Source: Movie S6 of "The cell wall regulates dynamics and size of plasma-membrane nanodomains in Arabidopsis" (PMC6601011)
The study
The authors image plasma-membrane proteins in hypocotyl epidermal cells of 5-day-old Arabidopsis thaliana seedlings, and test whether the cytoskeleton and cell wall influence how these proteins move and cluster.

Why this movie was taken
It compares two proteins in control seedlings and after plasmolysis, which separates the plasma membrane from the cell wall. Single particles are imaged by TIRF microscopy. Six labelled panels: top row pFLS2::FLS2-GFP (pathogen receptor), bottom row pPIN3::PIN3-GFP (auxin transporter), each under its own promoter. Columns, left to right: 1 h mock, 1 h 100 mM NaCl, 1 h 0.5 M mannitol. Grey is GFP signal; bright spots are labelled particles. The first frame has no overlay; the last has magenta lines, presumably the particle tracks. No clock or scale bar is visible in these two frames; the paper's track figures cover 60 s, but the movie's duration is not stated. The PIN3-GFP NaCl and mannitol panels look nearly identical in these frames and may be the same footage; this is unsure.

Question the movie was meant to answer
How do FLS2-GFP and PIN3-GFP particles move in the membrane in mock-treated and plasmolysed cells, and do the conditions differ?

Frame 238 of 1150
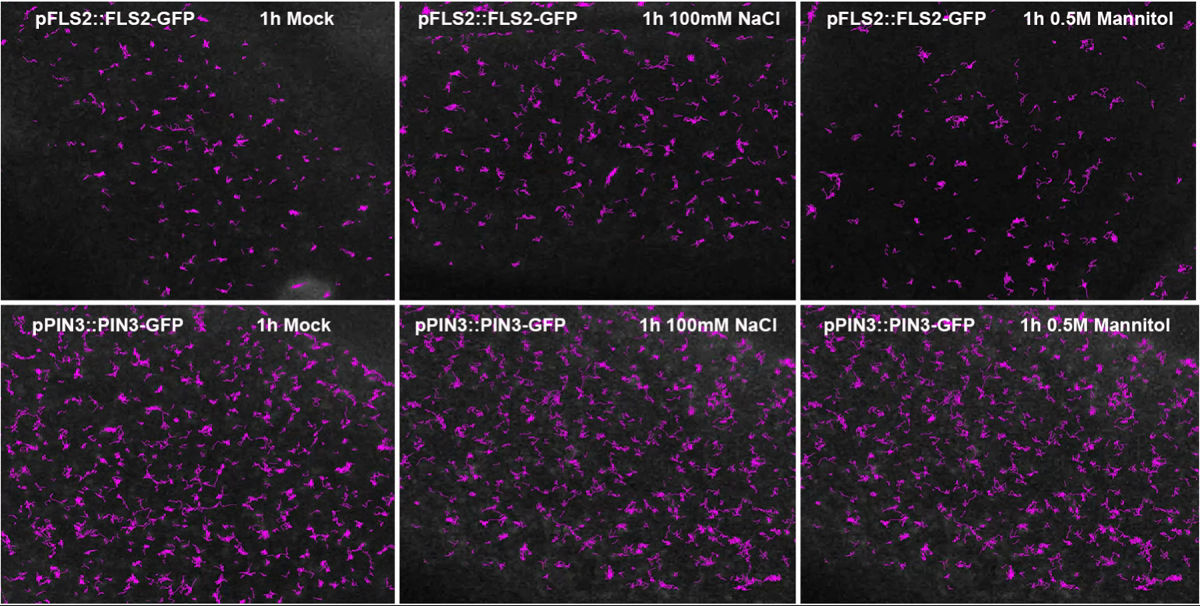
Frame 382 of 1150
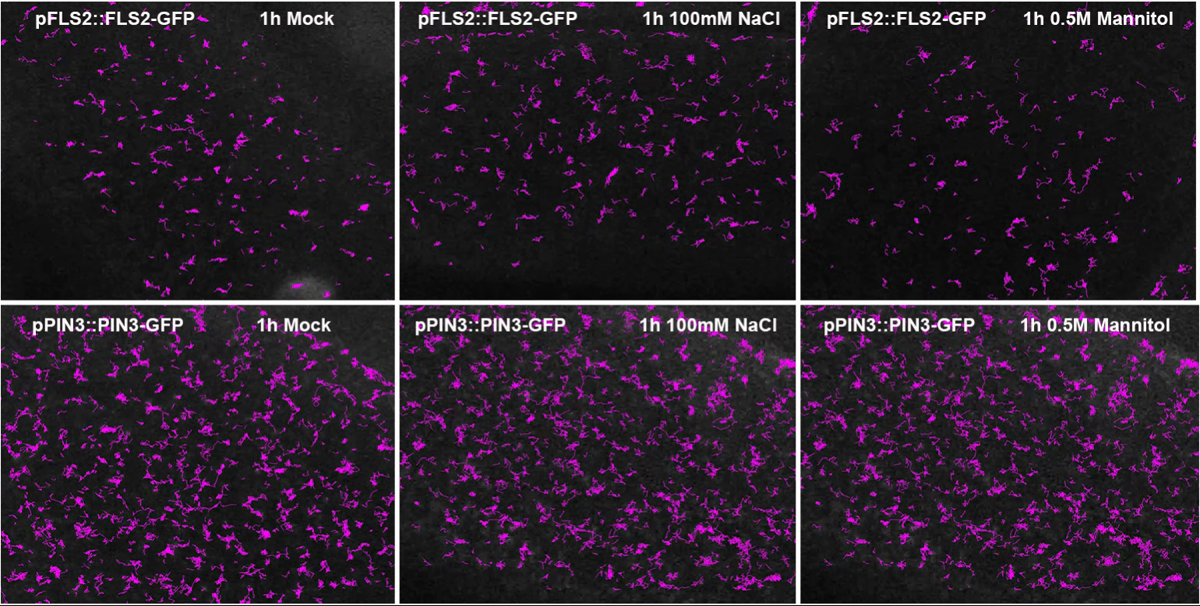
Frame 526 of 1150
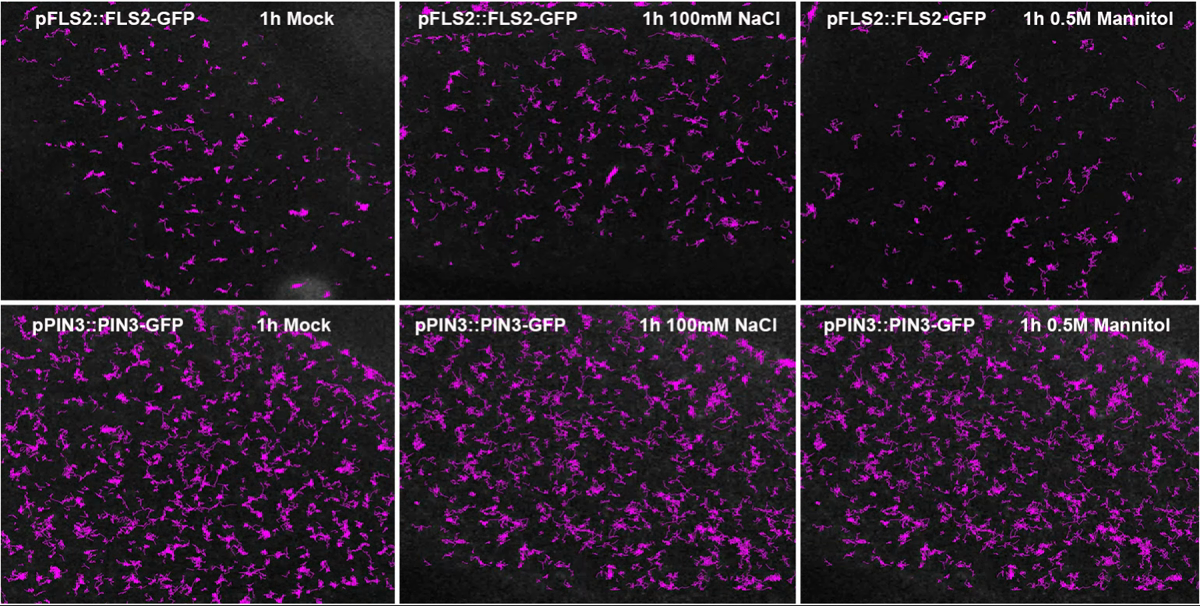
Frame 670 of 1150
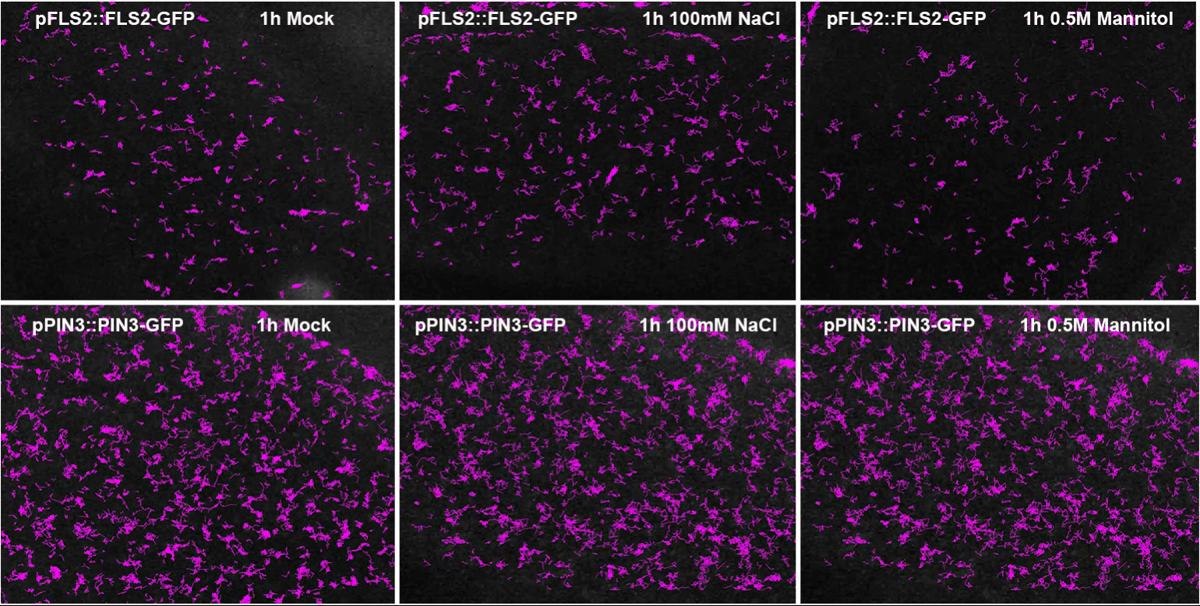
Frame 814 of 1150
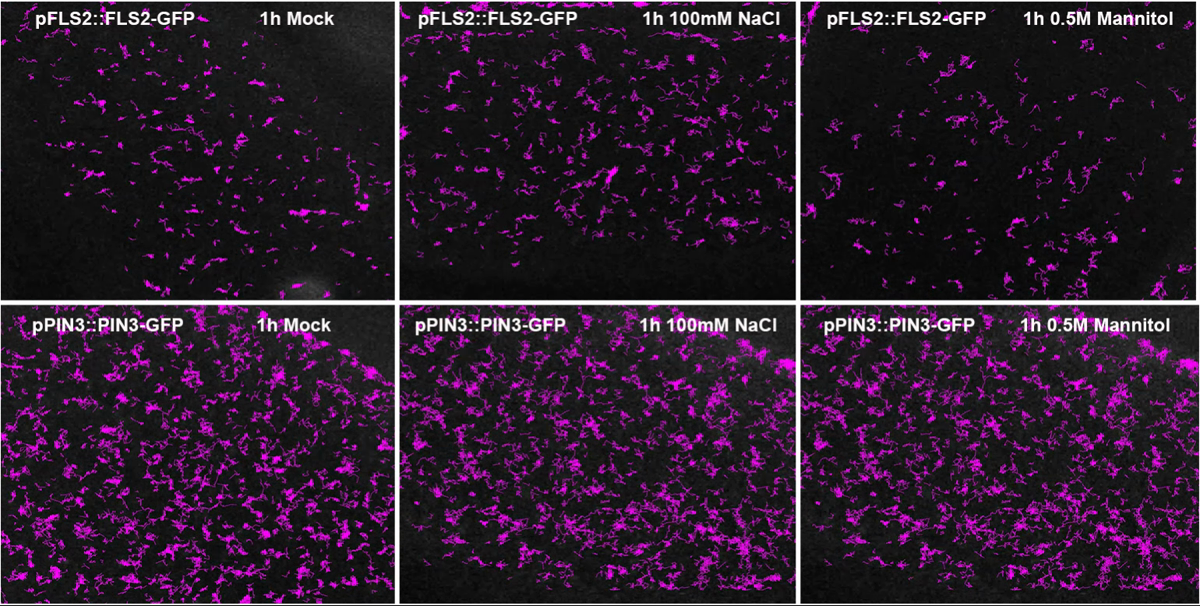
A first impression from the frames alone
An FLS2 body makes a long directed run among locally wandering receptors, and a nearby one makes a shorter run. Seen: a new, nearly continuous path appears beside this flank between the frame 460 and 624 sheets. Earlier notes followed a bright GFP body at its advancing tip, covering about five times a typical FLS2 track spread and then halting. A neighbouring spot moved a shorter distance and also halted. The path does not lengthen afterwards. Established: FLS2 undergoes constitutive endocytosis. Inference: this may be an endosome or secretory vesicle on the cortical cytoskeleton that pauses close to the membrane. If so, it would be a trafficking event mixed into data meant to measure membrane diffusion. Both runs occurring in one small area within a short period could reflect one shared cytoskeletal track, or chance.

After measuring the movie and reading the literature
Two bright FLS2 bodies make directed runs
In one untreated plant cell, two bright bodies in the immune-receptor channel move steadily in one direction while the receptor spots around them stay put; one clearly stops, and the other fades briefly before a parked body appears just beyond its path.

FLS2 normally sits in small, nearly immobile clusters, and this movie was made to measure how they jitter. In one mock cell, two bright bodies behave differently. No marker or second channel exists, so what they are and what moves them is untested.

Near the right flank a haze sharpens into a body at frames 425-470. It travels 39.8 display pixels by frame 582, with straightness 0.84 and a mean-squared-displacement exponent of 1.80. Then the evidence weakens. At frames 584-596 the signal halves and broadens; at frame 600 a bright body stands about eight pixels to the side and stays, and the overlay starts a separate patch there. One body leaving and re-entering focus is the simpler reading, and two simultaneous spots are not favoured, but a hand-over between two bodies is not excluded. The first reader's halt for this body is therefore likely, not shown. The second body runs 15.7 pixels, almost straight, and stops at about frame 602-610 with a continuous position. A body is in its row from frame 1. Typical track components span 8.3 pixels (n=186), and 5% exceed 24, so the second run is unusual for its straightness and not its length.

Both runs survive removal of the overlay. The panel drifts by 0.05 pixels or less. A detector finds these two runs and none in shuffled frames.

The count is two bodies in one recording. Movies S1, S2 and S5 reuse that recording. No accepted run appears in 6 of 6 other FLS2 panels, one cell each, and three of those had no trackable bright body. This says little about actin or microtubules.

The best reading is intracellular compartments carrying FLS2-GFP and moving directionally beneath the membrane (about 0.7). Streaming and an autofluorescent organelle remain possible. A shared cytoskeletal track is not supported, because the runs are roughly perpendicular, and a common stop cannot be claimed.

The paper fits free or confined diffusion and does not mention such runs. Its figures, including Fig. S5 for this experiment, show none recognisably. Bücherl and colleagues already describe mobile bright BRI1-GFP compartments among static FLS2 and BRI1 clusters, and omit them from quantification. What remains new is two measured runs in the FLS2-GFP channel. The finding is ordinary: a small caution that trafficking bodies are tracked alongside membrane particles, with little effect expected on averages over some 2,600 tracks.

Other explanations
1. Passive carriage by streaming or pushing by a moving organelle or strand: ~0.15. For: two bodies in one small region within a short time. Against: the runs are roughly perpendicular. Not tested further.
2. Autofluorescent or other non-FLS2 organelle: ~0.1. Cannot be excluded with one channel.
3. Membrane diffusion of a receptor cluster: ~0.03. Against: exponents and straightness.
4. Drift or membrane slip: ~0.02. Against: a check.
5. Several particles linked into one path: rejected for A up to frame 582 and for B by continuous GFP. Not rejected for A's last step to the parked body: a hand-over between two bodies at frames 584-600 is ~0.25 likely, even though two simultaneous spots are not favoured. This is a question about the halt and sits alongside the explanations above.
Shared cytoskeletal track: not supported (perpendicular runs). Common stop near frame 600-610: depends on A's insecure step; with n=2 it cannot be told from chance.

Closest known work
Nearest: PMC5383397 (opened; Bücherl 2017). Same: mobile, bright receptor-bearing endomembrane compartments among nearly immobile FLS2/BRI1 clusters, omitted from quantification. Differs: shown for BRI1-GFP, by confocal; in the passages read no run kinetics for FLS2. What is left as new: only the measured directed runs of two bright FLS2-GFP bodies in TIRF in an untreated hypocotyl cell.
PMC8745698 (opened): cellulose-synthase vesicles arrive near the membrane, move erratically, then pause with myosin XI. Differs in cargo and in the erratic approach.
PMC11268883 (opened): single-particle TIRF of FLS2 in hypocotyl; no such run in the passages read.
PMC3873229 (opened): flg22-induced FLS2 endosomes (abstract); no relevant motility passage returned.
PMC5401915 (opened): TIRF of endocytosis in root; no matching run in the passages read.
PMC3432474 (keyword read returned nothing; abstract): myosin XI-K on motile vesicles along F-actin.
Beck et al. 2012, cited in PMC5383397 and probably closest for FLS2 endosomes, was not found in my searches and not read.

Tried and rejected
Stitched path: rejected for A to frame 582 and for B, left open for A's last step. Two simultaneous spots at frames 552-620: not favoured in 18 of 18 windows, though several two-spot fits ran to the window edge, so the test is weak. Drift: rejected. Detector chance rate: 0 runs in one frame shuffle. Sparse sampling of S2: the detector still finds A and B after the same decimation. EGCG FLS2 hit at frame 817: flicker along a bright cell edge, rejected. PIN3 EGCG hit: 61 noise units, probably the large plastid-like object seen in frame 1, not tracked further. Independent replication: rejected, same footage. Pixel correlation of the S5 mock first frame was only 0.62 without alignment; identity rests on the matching runs and scene. A small spot moving toward B at frames 400-480 was too faint to use. A check returned no output and was rerun.

